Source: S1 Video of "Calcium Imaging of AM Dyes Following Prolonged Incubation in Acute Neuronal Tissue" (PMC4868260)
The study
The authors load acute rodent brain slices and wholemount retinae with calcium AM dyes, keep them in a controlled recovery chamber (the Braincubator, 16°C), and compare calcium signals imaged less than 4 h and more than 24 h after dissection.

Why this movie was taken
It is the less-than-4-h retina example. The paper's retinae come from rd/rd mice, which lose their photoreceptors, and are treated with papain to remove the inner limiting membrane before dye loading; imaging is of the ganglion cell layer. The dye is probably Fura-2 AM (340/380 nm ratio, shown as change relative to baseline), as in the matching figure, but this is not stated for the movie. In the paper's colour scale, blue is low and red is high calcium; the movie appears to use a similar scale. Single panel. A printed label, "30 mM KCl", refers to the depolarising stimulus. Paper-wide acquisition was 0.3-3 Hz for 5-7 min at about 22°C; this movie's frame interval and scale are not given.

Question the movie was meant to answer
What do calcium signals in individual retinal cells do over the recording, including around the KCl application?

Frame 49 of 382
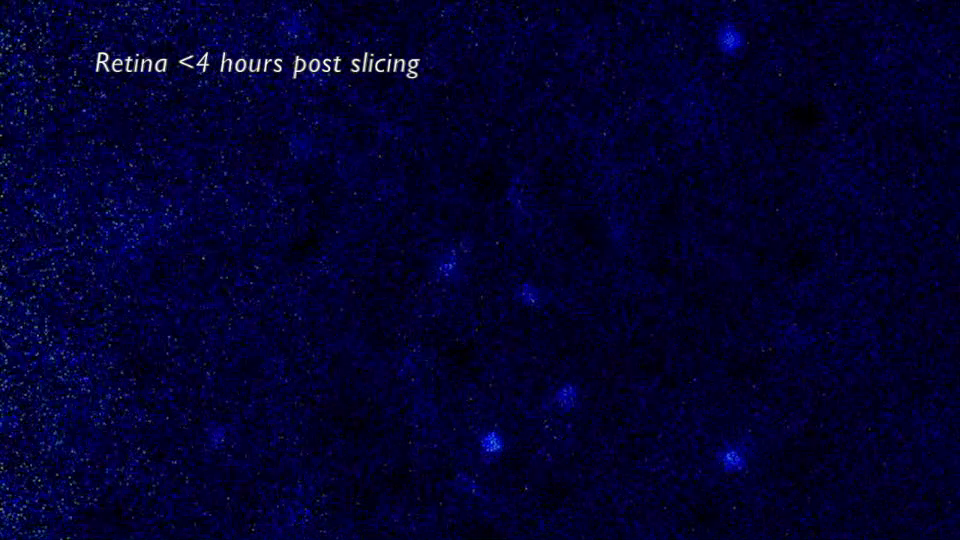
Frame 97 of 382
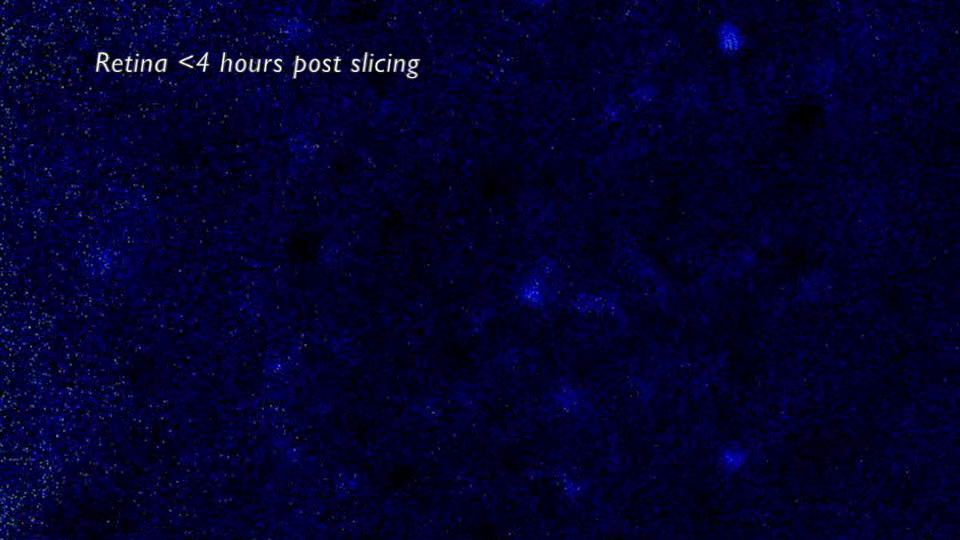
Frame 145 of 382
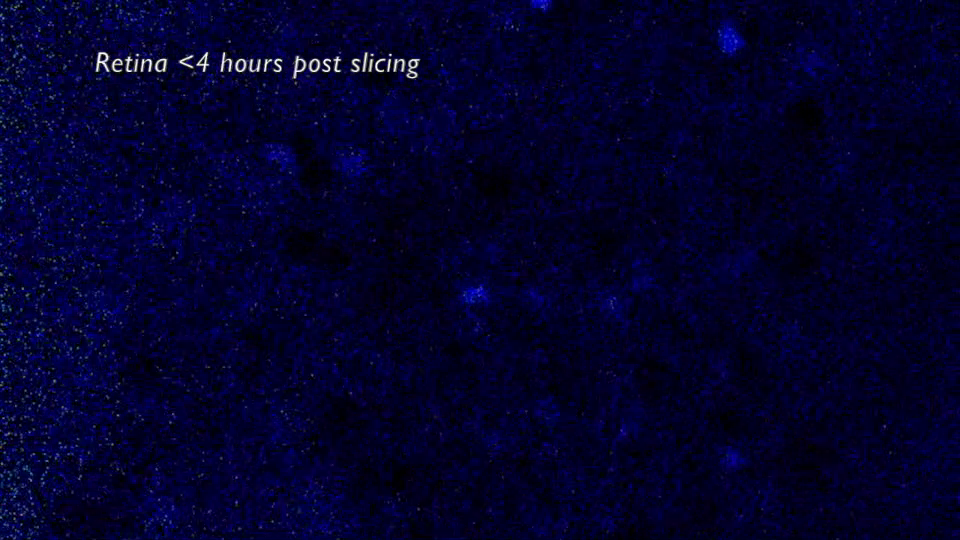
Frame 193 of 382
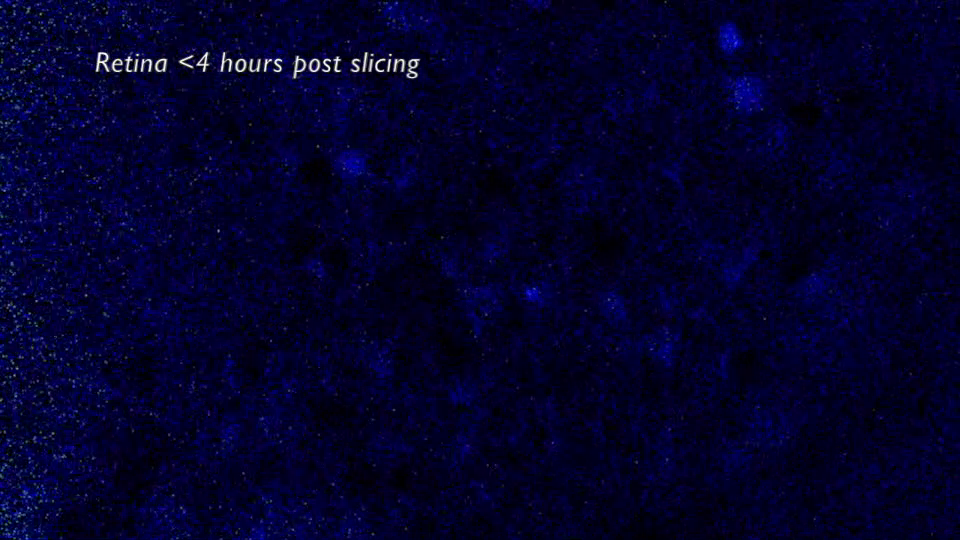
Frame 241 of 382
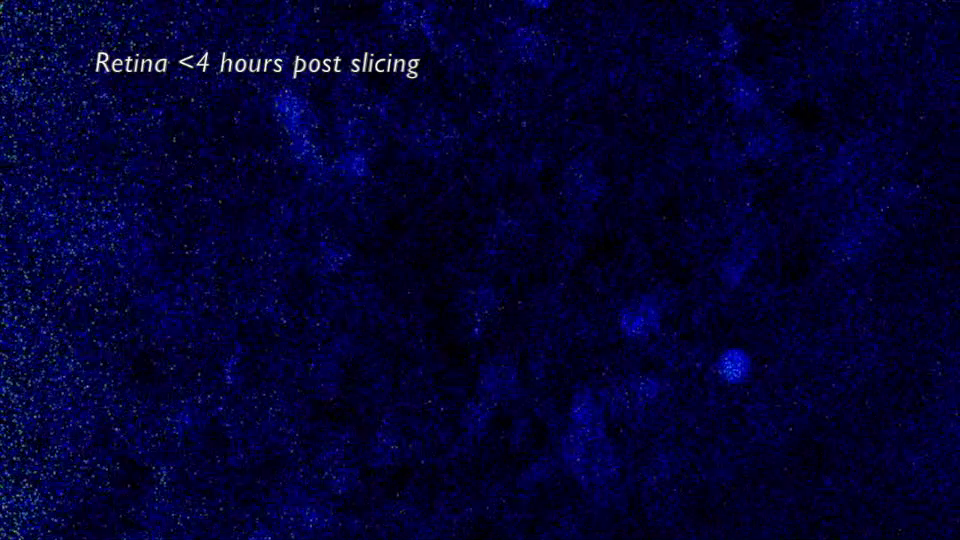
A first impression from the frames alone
The most persistently active baseline cell may fail to respond to KCl, and the label hides it. Seen: this soma is raised in sampled frames from 22 to about 186, then near baseline at 193. Around 240-251, while other cells join and before the label covers it, no raised soma is obvious there. The text then lies over the site, and no clear bright soma is evident when the label is nearly gone at 382. Inference: the cell may have lost excitability, dye or membrane integrity, or moved out of focus after long calcium loading. This gives its apparent clearance at 193 another reading: loss of function or signal rather than healthy recovery.

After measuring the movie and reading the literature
Once-active spot gives weak rise in potassium
One small retinal spot that held raised calcium for much of the baseline gave only a weak, blurred rise when potassium was added; this is a middling result among the other active spots, and the display cannot show whether the cell was damaged.

The baseline half of the observation holds. A compact spot at the lower right switches on between frames 14 and 15, holds a slowly falling calcium signal, and drops to near its surroundings by frame 188. It is one plateau, not repeated activity. It is still quiet when a neighbour begins to rise before the label appears.

The potassium half holds only in a weaker form. The label's letters move apart, so parts of the site can be read except at frames 321-340. Placing the same mask over other cells hardly changes their readings, so a strong response would have been detected. The site rises by 36, 61 and then 83 units in three windows, with contrast over its surround of 19, 30 and 50. Nine of 21 other active sites stand clearly above their surround at frames 286-318, with rises of 75-236; the target is below all nine then, but above two of them at 361-380. It ranks 13 to 15 of 22 by rise. So it is a weak, diffuse rise, not a failure to respond, and the label does not hide a strong response in the measured frames.

Why the rise is weak is untested. The movie shows only change relative to baseline, so dye loss, damage, focus change and a healthy weak response cannot be separated. The raw 340 and 380 nm images and an integrity dye are needed and are unavailable.

Weak or absent local KCl signal is common among active sites: 11 of 21 by one measure, 12 of 21 by another, with clear unlabelled examples. Random field positions also mostly lack contrast (76-86%), so some of these sites may simply not hold a responsive soma in focus. The target, with positive contrast, is not a clean member of that group.

I had linked non-response to small footprints. In this movie the link is present (rho 0.66, n=21), but in the >24 h retina movie it is not significant (rho 0.36, p=0.08, n=25). Twelve of 25 active sites there lack KCl contrast, but only 4 of 15 away from a moving dark structure. My earlier statement that eight of eight rose used selected responders. I make no claim about a cell class.

The paper's own figures already leave about 26-35% of loaded retinal cells not evoked by KCl, and it allows for papain damage (Fig 4; Fig 2, slices only). The nearest other opened work measures high-potassium calcium rises in selected ganglion cells. What is new is one site's trace, of low interest.

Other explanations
(1) Loss of excitability, dye or integrity: about 20%. For: long plateau, fairly abrupt end, weak later rise. Against: returns to its own starting level; sites without such a plateau also lack a KCl rise; some rise remains. The needed tests (raw 340 and 380 nm, integrity dye) cannot be run. Display noise at 200-225 matches the surround (20.2 v 18.9) but does not measure dye reliably.
(2) Out of focus or displaced: about 15%. For: several px of drift in KCl and a diffuse late signal. Against: a neighbour 85 px away stays compact and bright; re-centring finds no brighter spot; the drop came before KCl. Focus itself is untestable in a ratio display.
(3) A strong response hidden by the label: under 5%; not seen in the measurable frames, untested at 321-340.
(4) Genuine slow, small KCl response: included in the best explanation; the rise grows 36, 61, 83. It cannot be separated from surrounding glow.

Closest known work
PMC4868260 (source, opened) is nearest: same data, with a non-evoked fraction of about 26-35% in aggregate. What remains is the trace of this one site and the cross-check of active sites against KCl in one movie.
PMC3885580 (opened in passages): high K+ calcium rises in back-labelled rat retinal ganglion cells in wholemount; states displaced amacrine cells are about 60% of the layer. Same tissue layer and kind of stimulus; selected ganglion cells only.
PMC7711227 (opened in passages): high K+ can stop spiking while raising calcium chronically; explains quiet spiking, not a weak calcium rise.
PMC8806189, PMC4566075 (abstract openings only): Müller glia calcium transients in developing retina; different age and stimulus.
PMC13665424, PMC7020445 (keyword passages only): nothing relevant returned.

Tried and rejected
The first draft's claim that the target belongs to a small-footprint non-responding group: weakened by a check (target contrast positive) and by S2. The first draft's 'all eight S2 sites rose' was a selection of responders; the full list has 12 of 25 without contrast. Unmasked KCl reading at the target: label contamination. Noise as a dye proxy: r=0.17 with KCl rise, not usable. Baseline-to-KCl registration: correlation about 0.2, not applied. Script failures rerun.

